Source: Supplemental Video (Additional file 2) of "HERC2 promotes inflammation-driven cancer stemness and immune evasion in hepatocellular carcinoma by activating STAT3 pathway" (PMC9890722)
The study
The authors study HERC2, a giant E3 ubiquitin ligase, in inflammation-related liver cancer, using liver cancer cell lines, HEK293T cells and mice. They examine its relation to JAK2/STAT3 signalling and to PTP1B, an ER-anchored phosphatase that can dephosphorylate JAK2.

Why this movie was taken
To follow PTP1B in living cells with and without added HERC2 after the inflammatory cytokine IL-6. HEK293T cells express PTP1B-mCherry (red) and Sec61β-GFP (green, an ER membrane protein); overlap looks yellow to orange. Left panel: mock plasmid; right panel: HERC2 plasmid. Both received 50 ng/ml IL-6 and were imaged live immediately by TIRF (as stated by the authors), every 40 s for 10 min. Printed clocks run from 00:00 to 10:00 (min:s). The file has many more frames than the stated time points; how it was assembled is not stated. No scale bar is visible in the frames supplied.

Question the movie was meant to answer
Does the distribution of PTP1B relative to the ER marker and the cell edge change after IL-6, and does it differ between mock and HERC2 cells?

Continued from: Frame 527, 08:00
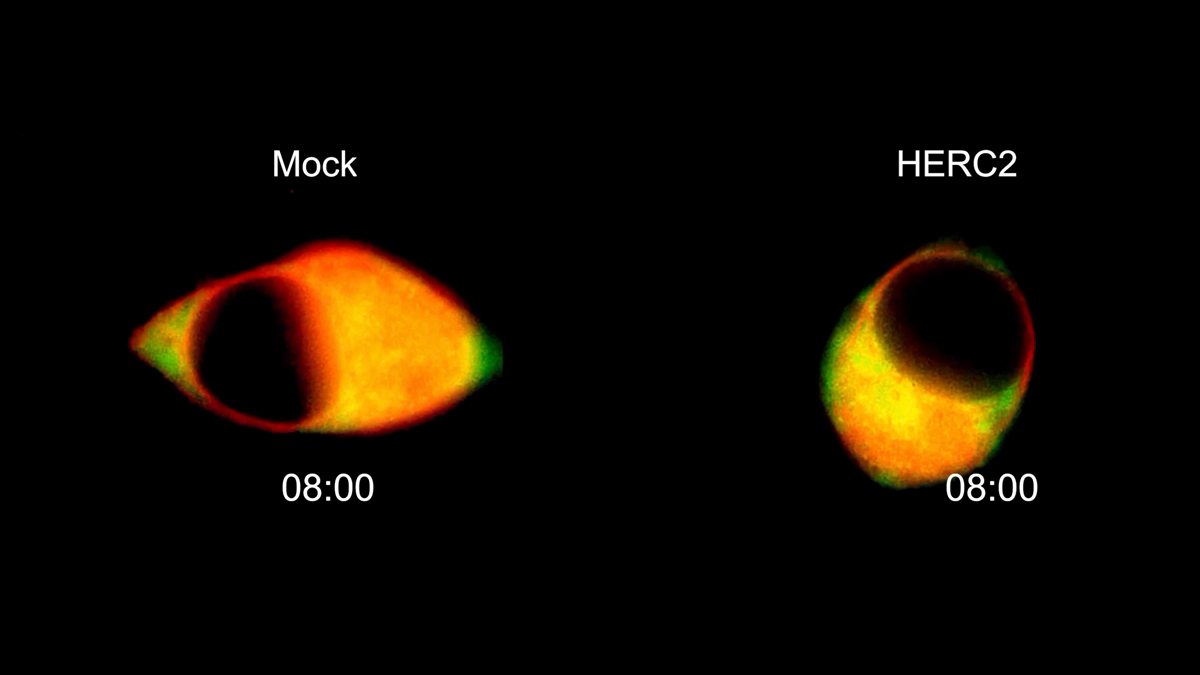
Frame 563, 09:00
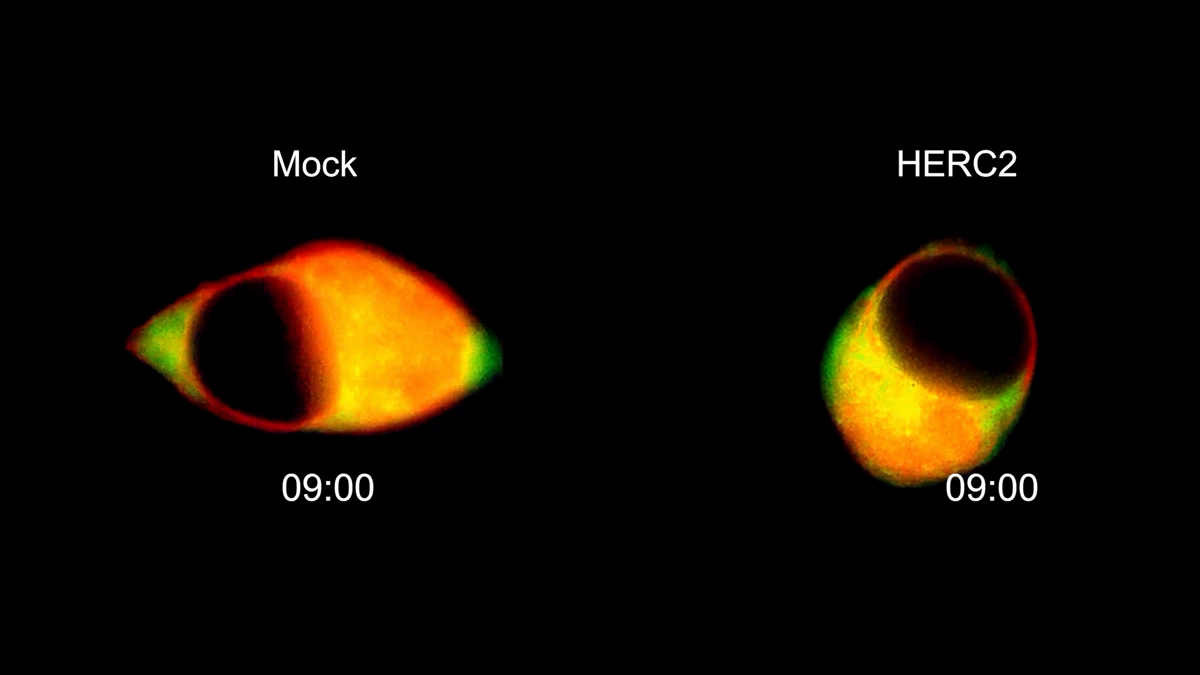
The mock cell's ER now changes most clearly. In its nuclear-side tip, where mixed signal had repeatedly advanced, Sec61β recovers and dominates about two fifths of the area, with mixed signal still filling the part nearest the nucleus, and the tip extends slightly. The PTP1B-rich cap at the apex shrinks somewhat but remains, still almost free of Sec61β. The mixing inside the tip was therefore reversible, probably ER sliding in and out of this thin region, though a small focus or height change could alter the balance too. The cap has outlived that reversal, so the apex and the tip interior vary partly independently.

In the HERC2 cell, Sec61β gains a little in the cytoplasm near the nucleus, along the flank and in the wedge by the rim. Cytoplasm farther away still leans toward PTP1B, and the rim beyond the nucleus stays thin and local.

The larger change falls in the mock cell this time, which weakens my earlier impression that the HERC2 cell's ER is the more mobile. The single step preceded the 09:00 label, but counting samples puts it near 9:20, so the images run a little ahead of the clock. Neither cell shows PTP1B build-up around its whole edge.

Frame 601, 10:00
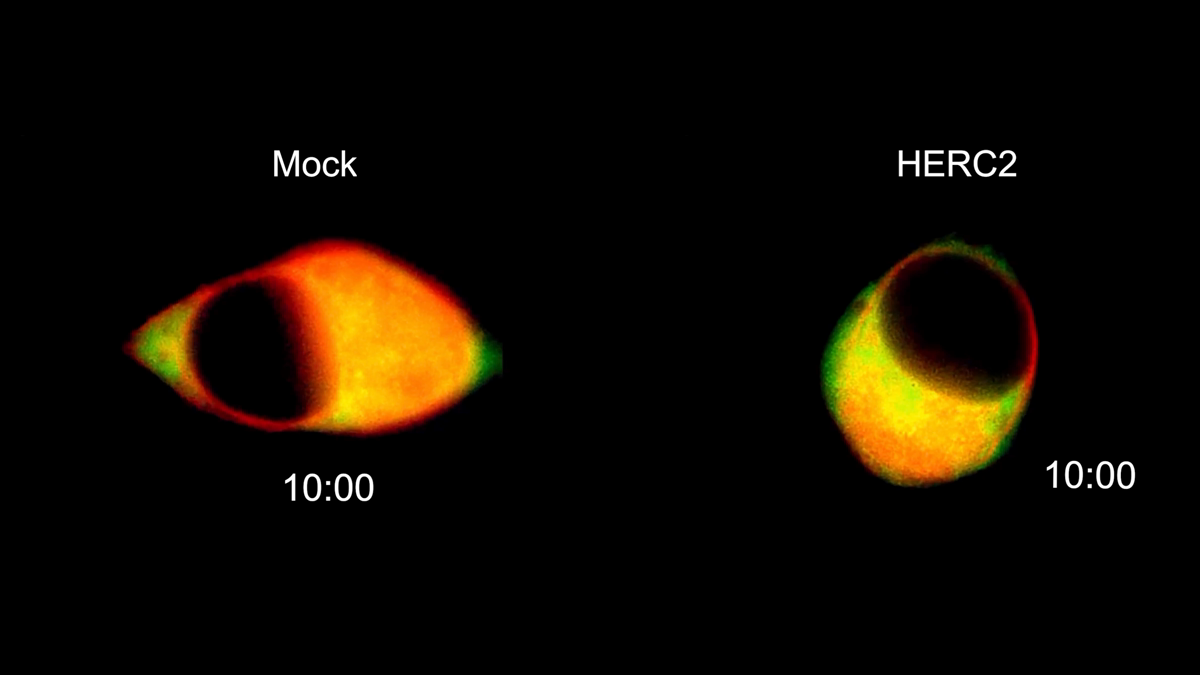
The HERC2 cell's ER rearranges most in this last change, and its PTP1B-weighted rim beyond the nucleus strengthens. A PTP1B-containing strand now continues from the rim alongside the Sec61β-rich wedge, which has split into two patches. Farther from the nucleus, a Sec61β-rich fringe lies outside this strand, so there it more likely marks ER inside the cell than PTP1B at the plasma membrane. Sec61β also gains in the compact patch and flank, while the PTP1B-weighted cytoplasm shrinks back from the nucleus. Sliding ER sheets probably explain these mixed local changes, perhaps with some focus change.

In the mock cell, mixed signal re-enters the nuclear-side tip, Sec61β falls slightly in the cytoplasm, and the border persists. The tip extends once more with its PTP1B-rich, Sec61β-poor cap at the front.

The image changes once before the clock reaches 10:00, then holds. The recording therefore ends with a locally stronger HERC2 rim that has reversed before, and with a mock apex cap that has lasted since about 6 min. That contrast is in the direction expected if HERC2 restrains PTP1B at the edge, but no whole edge fills with PTP1B, and a single cell per condition leaves a HERC2 effect undemonstrated.

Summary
PTP1B is anchored in the ER facing the cytosol, so it reaches receptor-bound JAK2 where ER membrane meets the receptor complexes. At 00:00 both cells hold most PTP1B mixed with Sec61β beside a probable nucleus. The mock cell already has a PTP1B-weighted border and Sec61β-rich tips, while the HERC2 cell has a faint rim beyond its nucleus. Over 10 min the ER shifted in fifteen discrete steps, matching samples every 40 s.

In the mock cell, PTP1B entered the nuclear-side tip gradually and from about 6:00 formed a small Sec61β-poor cap at its apex. The cap was largest near 7:20–8:40 and was still there at 10:00, while the tip lengthened slightly. The rest of the border persisted. In the HERC2 cell, Sec61β weighting rose to about 3:20, collapsed at 4:00, rose again by 7:20, eased, and was high at 10:00. Its rim also swung: brighter than at the start near 3:20–4:00, 6:40–7:20 and 10:00, and back near its starting level at 4:40 and 8:40–9:20. The cell drifted slowly toward its rim side. Sliding ER, cell height and focus probably explain most of these swings. Display of PTP1B is saturated over much of the cytoplasm, so balance shifts there mainly report Sec61β.

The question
The movie answers this partly. After IL-6, PTP1B's balance with Sec61β changes locally, but neither cell fills its whole edge with PTP1B. The mock cell makes one sustained local gain, the apex cap, in which PTP1B passes from lagging behind Sec61β to leading it. The HERC2 cell forms no comparable cap, and its rim gains repeatedly reverse, although the rim ends roughly 30% brighter than it began.

This difference is in the direction expected if HERC2 restricts PTP1B's access to the edge, and PTP1B can restrain IL-6 signalling and dephosphorylate JAKs in vitro (PMC10267100). Much of the contrast between the cells, including the mock border, precedes IL-6 at 00:00, however. One cell each, no unstimulated control and no plasma membrane marker leave both IL-6 dependence and a HERC2 effect unproven.

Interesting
1. The mock apex cap builds over several samples and outlasts a return of Sec61β to the tip interior at about 9:20. ER contacts or a growing protrusion could deliver PTP1B there; in other cells ER-bound PTP1B reaches plasma membrane substrates at specialised sites (PMC3360045). I am confident of the change, because shifts between the channels elsewhere in the cell are much smaller, but unsure of its cause. A plasma membrane dye, an ER–plasma membrane contact marker and cells without IL-6 would test this.

2. Sec61β-rich, PTP1B-poor regions recur at the mock tips and in the HERC2 flank, wedge and compact patch. ER proteins may be unevenly distributed, or the ER there may differ in shape. The pattern is clear, but channel scaling or misalignment could contribute. Swapping fluorophores, adding another ER marker and super-resolution imaging would help.

3. PTP1B weighting is strong where nucleus and cell edge lie close together, including the fluctuating HERC2 rim. Nuclear-envelope PTP1B could therefore look like plasma membrane recruitment. I am moderately confident that this ambiguity matters. Lamin and membrane markers in three-dimensional imaging, plus a PTP1B–JAK2 proximity assay, could separate these possibilities.

